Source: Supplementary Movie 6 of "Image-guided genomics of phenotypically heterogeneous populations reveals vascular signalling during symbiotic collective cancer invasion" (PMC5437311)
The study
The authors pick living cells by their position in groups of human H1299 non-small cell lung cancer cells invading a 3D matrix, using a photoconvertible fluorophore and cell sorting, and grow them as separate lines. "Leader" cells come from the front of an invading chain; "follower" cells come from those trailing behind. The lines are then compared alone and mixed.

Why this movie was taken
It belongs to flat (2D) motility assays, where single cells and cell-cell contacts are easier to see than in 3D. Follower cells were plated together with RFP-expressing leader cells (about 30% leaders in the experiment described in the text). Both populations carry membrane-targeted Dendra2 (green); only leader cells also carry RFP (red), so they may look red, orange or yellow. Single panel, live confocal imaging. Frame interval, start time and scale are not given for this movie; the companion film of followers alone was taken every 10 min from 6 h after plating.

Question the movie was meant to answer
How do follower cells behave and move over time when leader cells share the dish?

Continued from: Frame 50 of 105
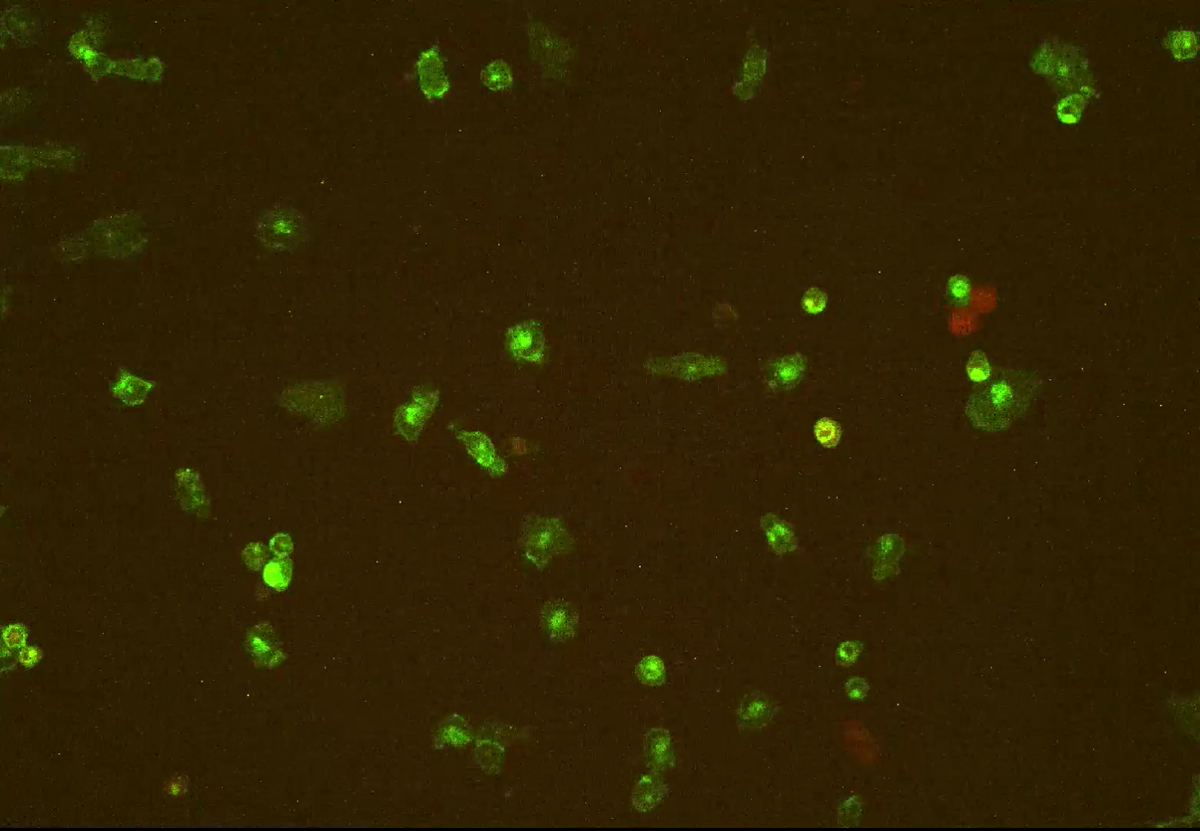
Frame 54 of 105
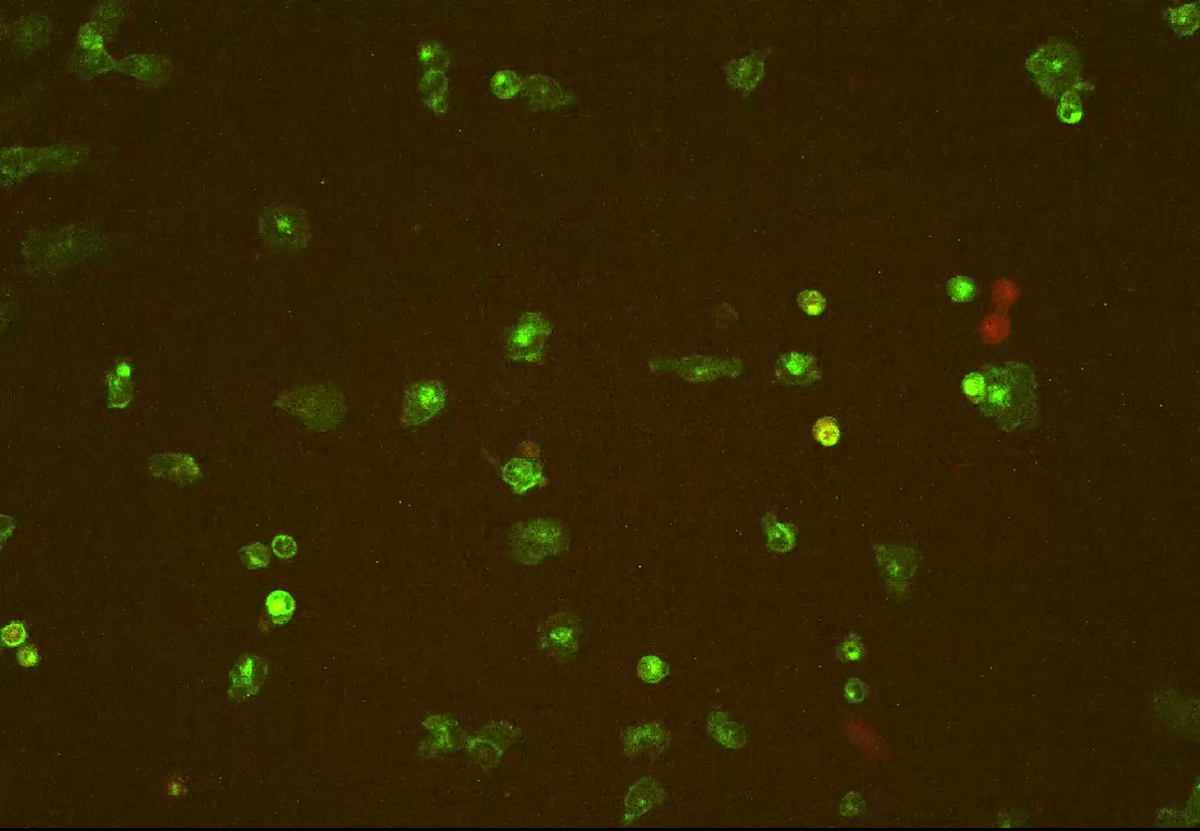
The probable followers keep trading contacts, and even the long-lived bright cluster now gives way. Its brightest cell stays against the two small round cells through frame 53, then lies clear of them at frame 54, still round and beside a faint RFP body. A sudden release after long attachment suggests adhesion failing under load, perhaps pulled by the cell it overlaps, rather than steady crawling. Low in the field, the joined pair stretches its link to a strand by frame 53 and parts.

Along the top, a flat follower compacts, crosses toward a round neighbour and touches it by frame 54. The adjacent cell, a smooth sphere at frame 48 and lengthened at frame 50, is two stacked, ring-edged bodies from frame 51 with a bright edge between them, so mitosis followed by cytokinesis is the best reading.

The follower beside the small RFP cell shifts against it and rounds up, leaving a thin process behind. The RFP pair separates from its Dendra2-bright neighbour by frame 52, and that cell stays round, so prolonged leader contact left no visible motility there.

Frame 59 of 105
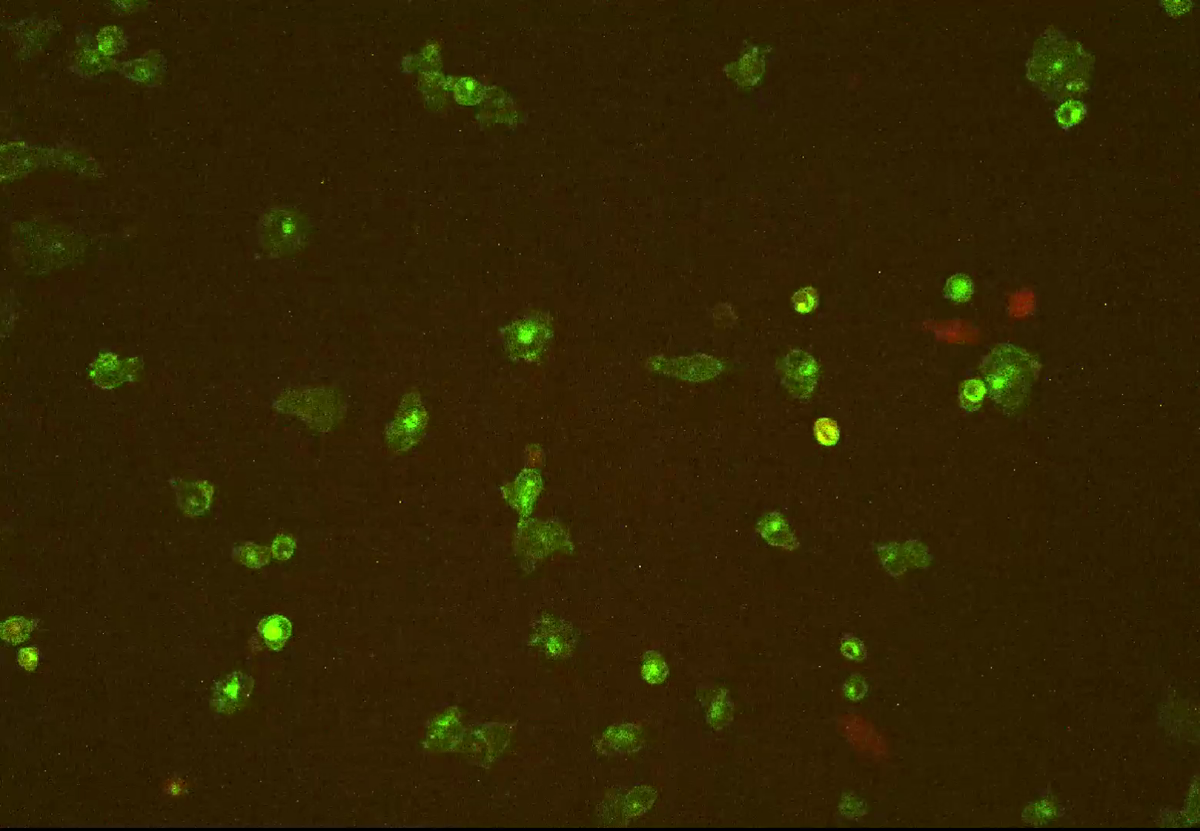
Leaders are not simply inert: the RFP cells now polarise, and a long-lasting leader contact breaks. The long-paired RFP cells still touch at frame 56; by frame 57 the lower one has pulled away, and by frame 59 it is a spindle lying apart from its compact partner. Probably its protrusion and traction overcame their adhesion. The separate RFP cell low in the field has also stretched to about twice as long as wide by frame 57, while hardly travelling, so leader elongation does not need separation from a partner. The nearby Dendra2-bright cell stays round, so this movement has not visibly recruited a follower.

The probable followers, meanwhile, assemble a short chain. Along the top, the round cell and its flat companion travel together to the two stacked cells, and the four are joined by frame 59, so contacts can survive joint movement for a while.

The follower beside the small RFP cell withdraws its thin process, then elongates away from that cell and meets the follower below, repolarising while keeping leader contact. At lower right, a flat cell becomes two-lobed by frame 58 without first rounding up, so separating overlapped cells or a shape change seem likelier than mitosis.

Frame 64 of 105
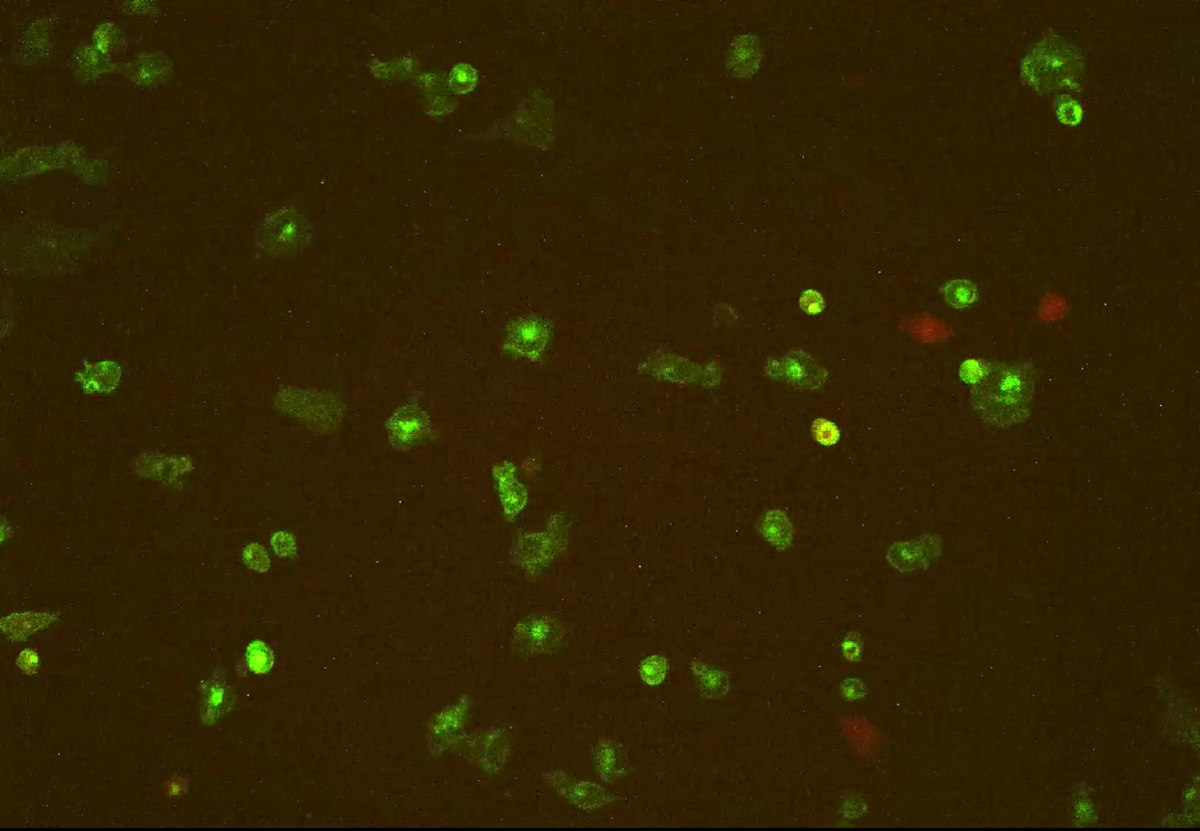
The short chain of probable followers breaks within one frame interval, so their contacts survive shared movement only briefly. Its flat member is free by frame 60, then spreads into a dim fan with a tail pointing back toward its former partners. It is probably led by a broad lamella, with slow rear release. The other three stay joined while the outermost stretches away. The follower beside the small RFP cell loses the neighbour below it and edges off the RFP cell, pushing out protrusions on its far side.

The RFP partners keep moving apart, both now displaced, and the spindle shortens, consistent with rear retraction. Their Dendra2-bright neighbour shows a wider, thinner margin by frame 64, perhaps its first spreading; this comes after contact ended, so delayed leader influence and spontaneous spreading are both possible.

At the left edge, one double-signal body flattens and tapers while the other stays round, which argues against the fragmentation I considered for that body and suggests a live, polarising leader.

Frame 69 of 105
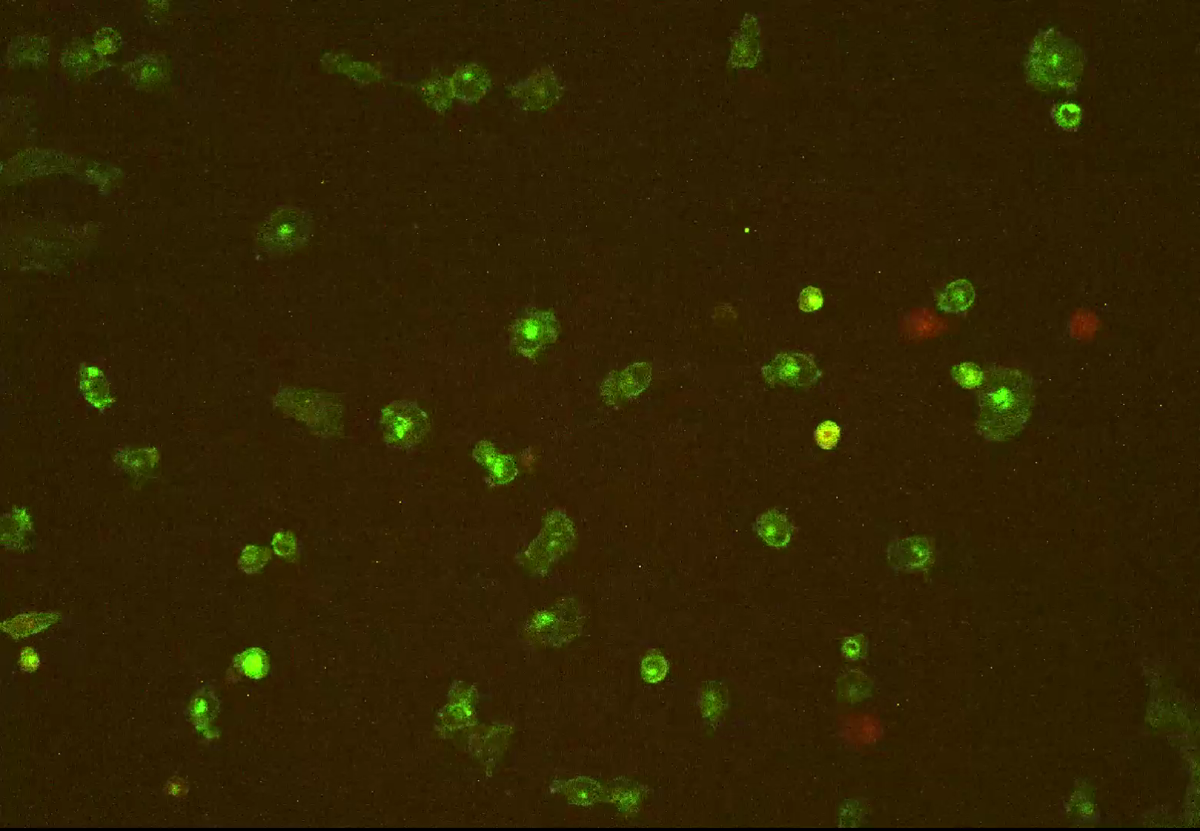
The probable followers run through repeated protrusion and rear-release cycles, each cell largely on its own. The spindle right of centre shifts its body toward one end, leaves a tail by frame 66, then draws it in and is compact by frame 69, as if actomyosin contraction finally released a lagging rear. The fan-shaped cell at the top likewise withdraws its tail and lamella by frame 66, then edges back toward its old partners, while the chain's outermost cell pulls away on a thin strand.

The follower beside the small RFP cell reverses its retreat, becoming two-lobed with one lobe against that cell, so leaving it was not lasting. Low in the field, two followers join side by side. The two-lobed cell at lower right becomes a single body, favouring a shape change over separating cells.

The former RFP partners move farther apart and round up. A small follower near another RFP cell flattens by frame 69; contact is unclear, so local leader influence is only a possibility.

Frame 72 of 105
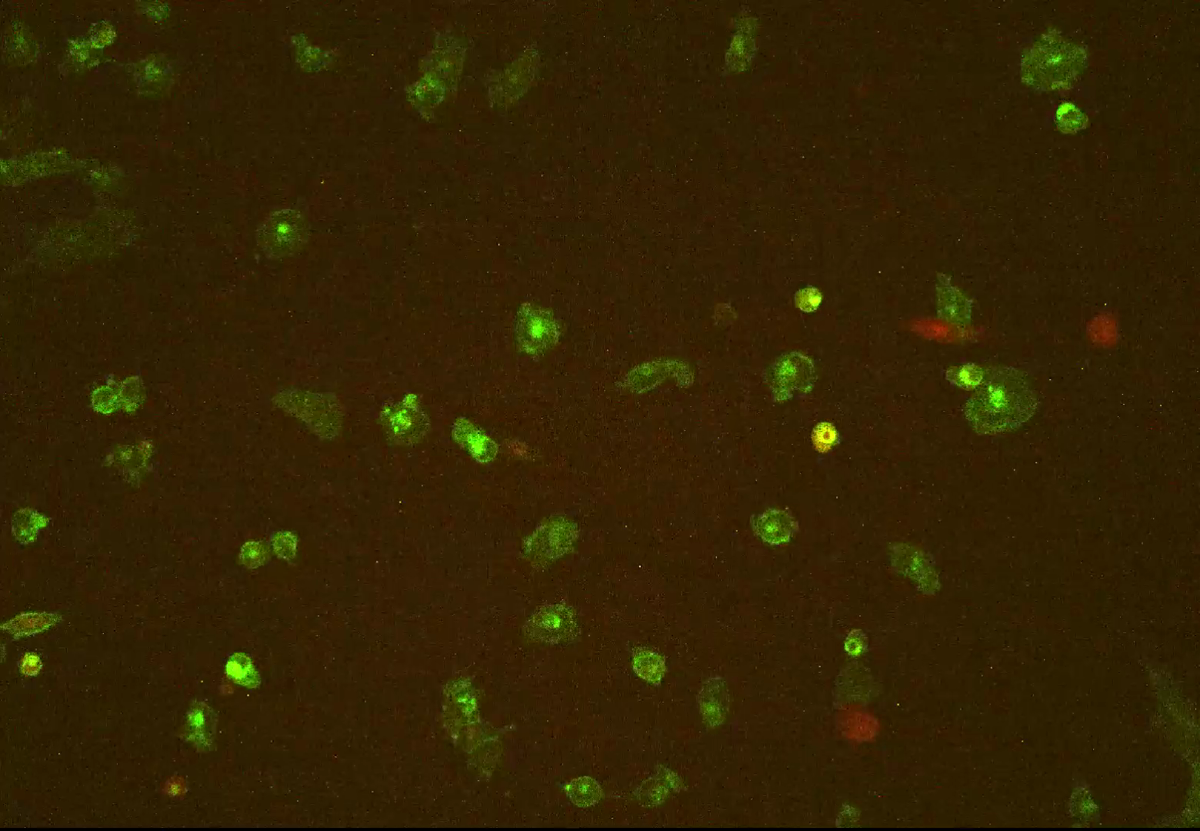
Leaders and followers now change shape in contact at two places, the clearest coupling so far. By frame 71 one of the former RFP partners stretches from a round body into a spindle, while the round follower presses against it, spreads over its edge and by frame 72 extends a pointed process away. Low in the field, the small follower that flattened beside another RFP leader spreads further and abuts that leader from frame 70, with no gap left. Contact may trigger protrusion, but this second follower began to flatten before clear contact, and one near the centre elongates into a broad-ended curve with no leader touching it, so coincidence remains possible.

Near the left edge, an irregular follower rounds by frame 71 and is two adjoining, ring-edged bodies by frame 72. Division fits, though such a brief round stage leaves overlap possible.

Follower contacts still fail under traction. The top chain's outermost cell loses its strand by frame 70 and compacts as the cells left behind flatten, and a pair at the bottom parts. The follower beside the small RFP cell merges its lobes into an elongated body and withdraws again, so leader contact does not reliably hold followers.

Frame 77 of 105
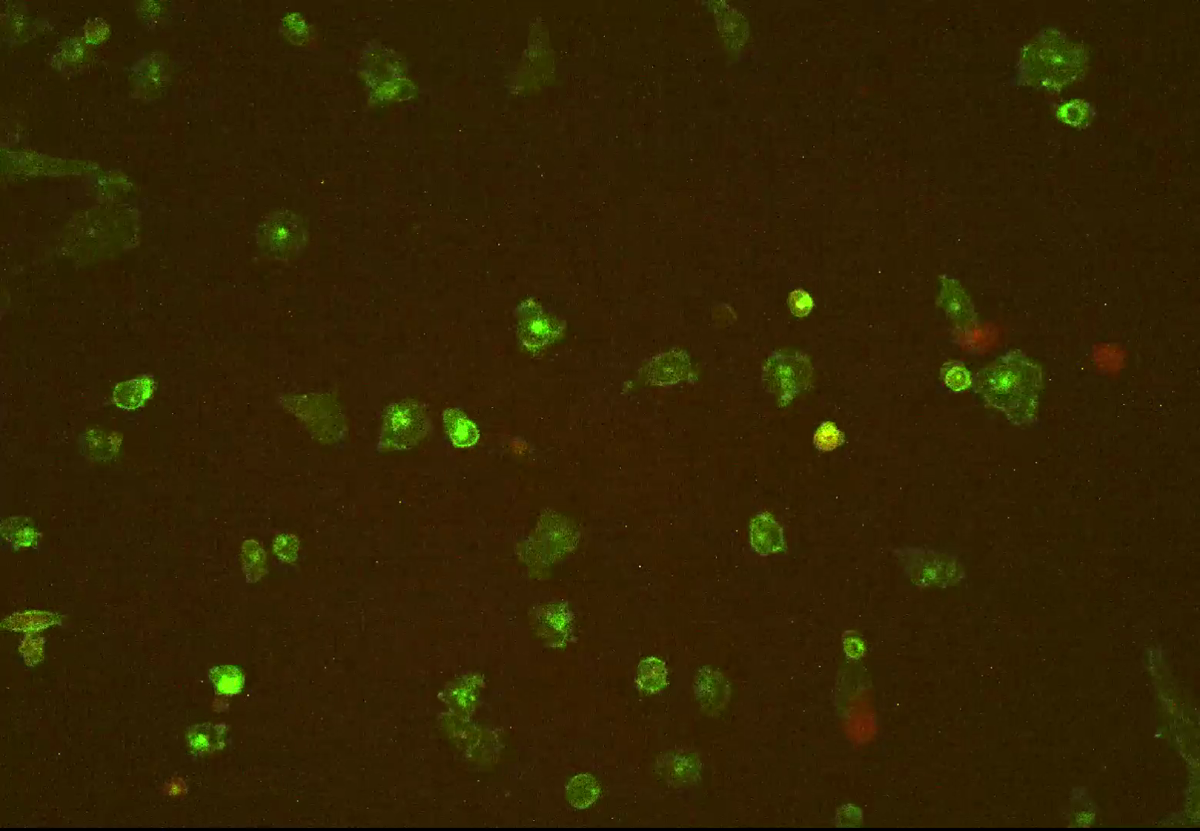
The two mixed leader-follower contacts persist while the cells change shape. The RFP leader at right withdraws its ends and is compact by frame 77, having shifted toward the large flat follower below; the follower touching it narrows into an elongated shape but keeps contact, so the leader is not simply pulling it along. Low in the field, the flattened follower lengthens toward its RFP leader and by frame 77 overlaps its flank, so adhesion there holds too, with no towing.

The round double-signal body at the left edge finally spreads, flattening by frame 76 and reaching the spindle-shaped leader beside it by frame 77. Both bodies can therefore remodel their shape, as living daughters of the probable leader division would.

My division reading near the left edge weakens: the two ring-edged bodies are one elongated outline by frame 74 and stay so, better explained by overlapping cells, a reabsorbed large bleb or failed cytokinesis.

Probable followers elsewhere still cycle independently. The curved central cell broadens ahead of a thin tail, the follower beside the small RFP cell compacts and moves farther off, and one bottom cell, freed from its partner, becomes a smooth sphere, possibly entering mitosis.

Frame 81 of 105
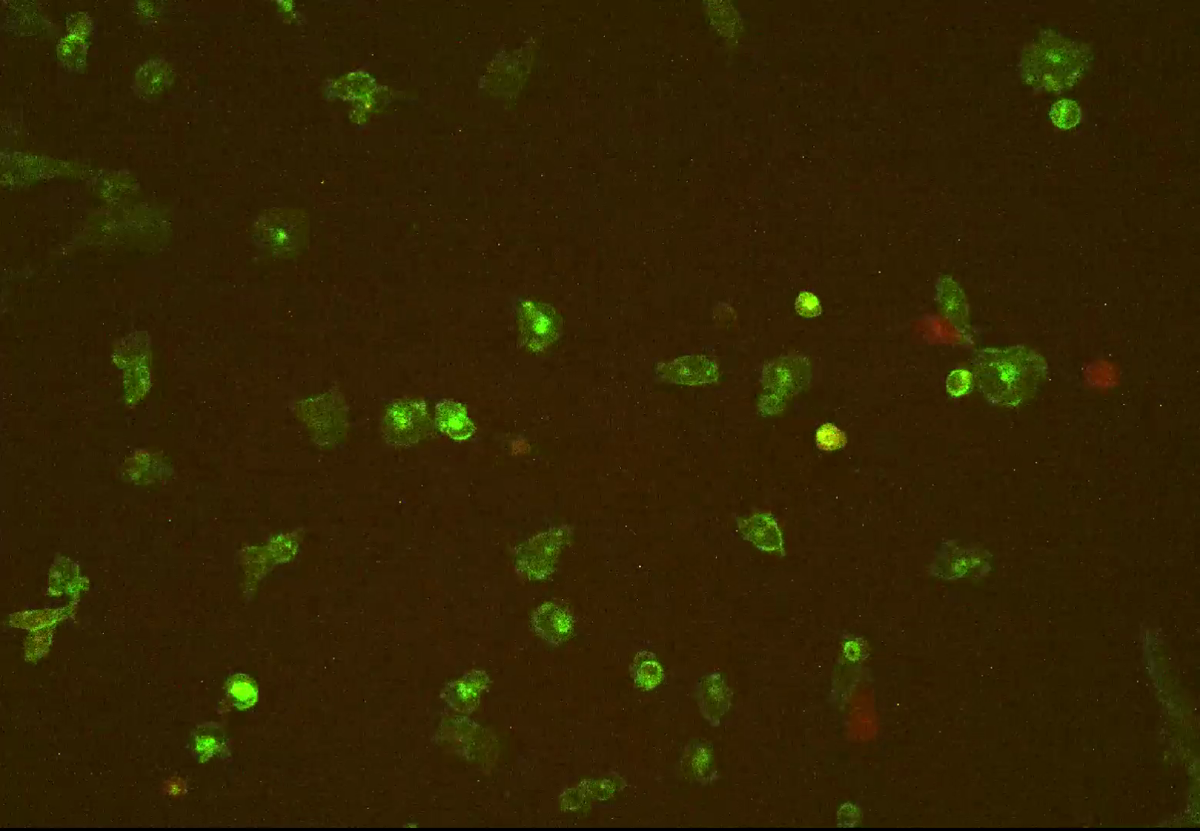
Mitosis is confirmed for the smooth sphere low in the field: it elongates and constricts by frame 78, becomes two adjoining bodies by frame 80, and the daughters begin to flatten, so these cells keep proliferating while they migrate.

The coupled RFP leader stretches at frame 78, then passes beneath or alongside the attached follower and lies on its far side by frame 80. The follower stays elongated and extends a tip to the large flat follower, taking up the space the leader left. Their adhesion evidently permits sliding, but shows no towing.

At the left edge, a spindle-shaped double-signal leader extends a process while a probable follower crawls toward it, and they touch by frame 81. Attraction or chance would both fit.

Probable followers also pair up: two small cells join by frame 78 and stay joined, and the one beside the small RFP cell reaches its opposite neighbour. The disputed two-bodied cell near the left edge now spreads as one elongated outline, further weakening division there.

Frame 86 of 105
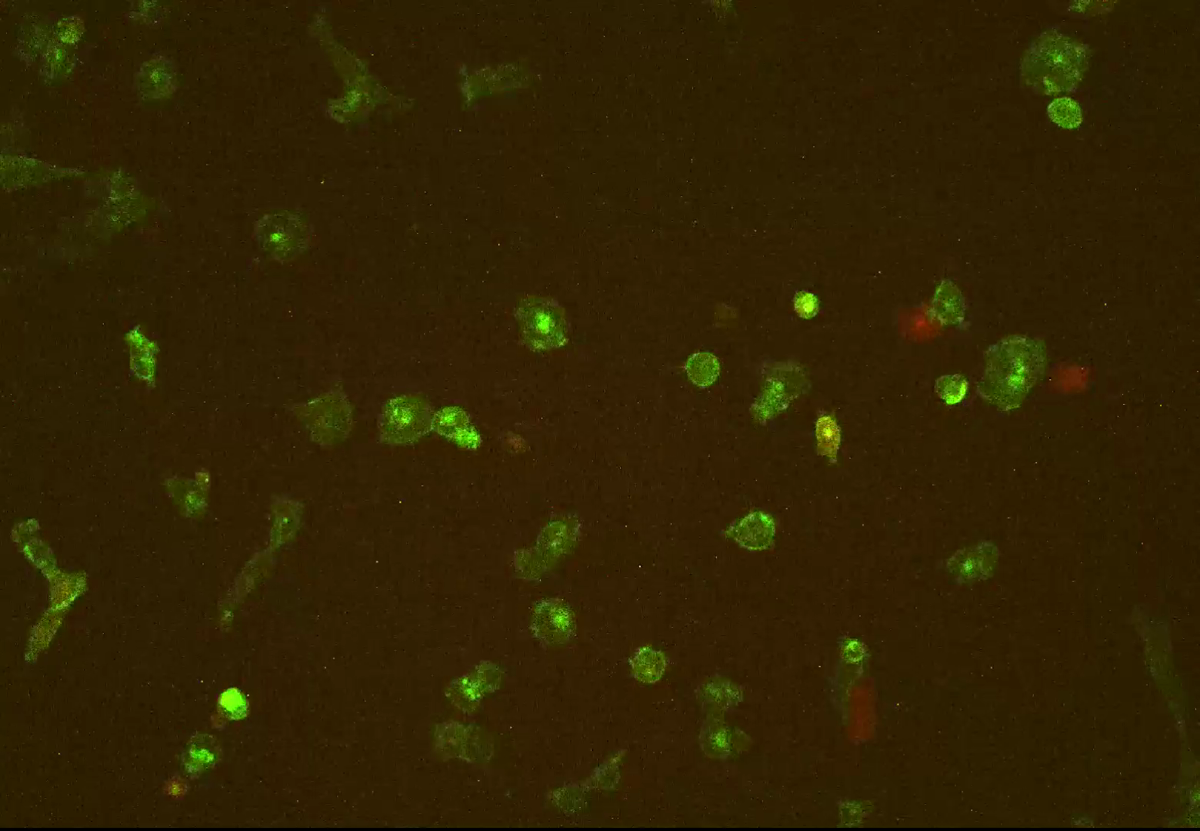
Leaders and followers now share a short chain at the left edge, with contact holding as the cells change shape. By frame 83 the touching follower extends a long process away from the double-signal leaders, and by frame 86 the cells lie nearly end to end. Mutual repulsion of protrusions at a contact would fit, so this is not evidence of towing. Low in the field, the other lasting mixed contact takes a similar form: the RFP leader lengthens to about twice its width with the flattened follower stretched along its flank, and neither travels far.

The lone RFP leader at right crawls toward the large flat follower, closing a gap of nearly one leader diameter to a narrow space by frame 86. On that follower's opposite side, the coupled follower withdraws its tip and compacts, still against its own leader. A long-round double-signal cell right of centre tapers by frame 86, so inactivity among leaders was not permanent.

Probable followers form comparable links: two low cells join by frame 83, a pair at left stretches over a narrowing waist, and the recent daughters flatten and draw apart without fully separating. Another follower near the centre becomes a smooth sphere by frame 83, possibly entering mitosis, while one at the top spreads long arms without visible leader contact.

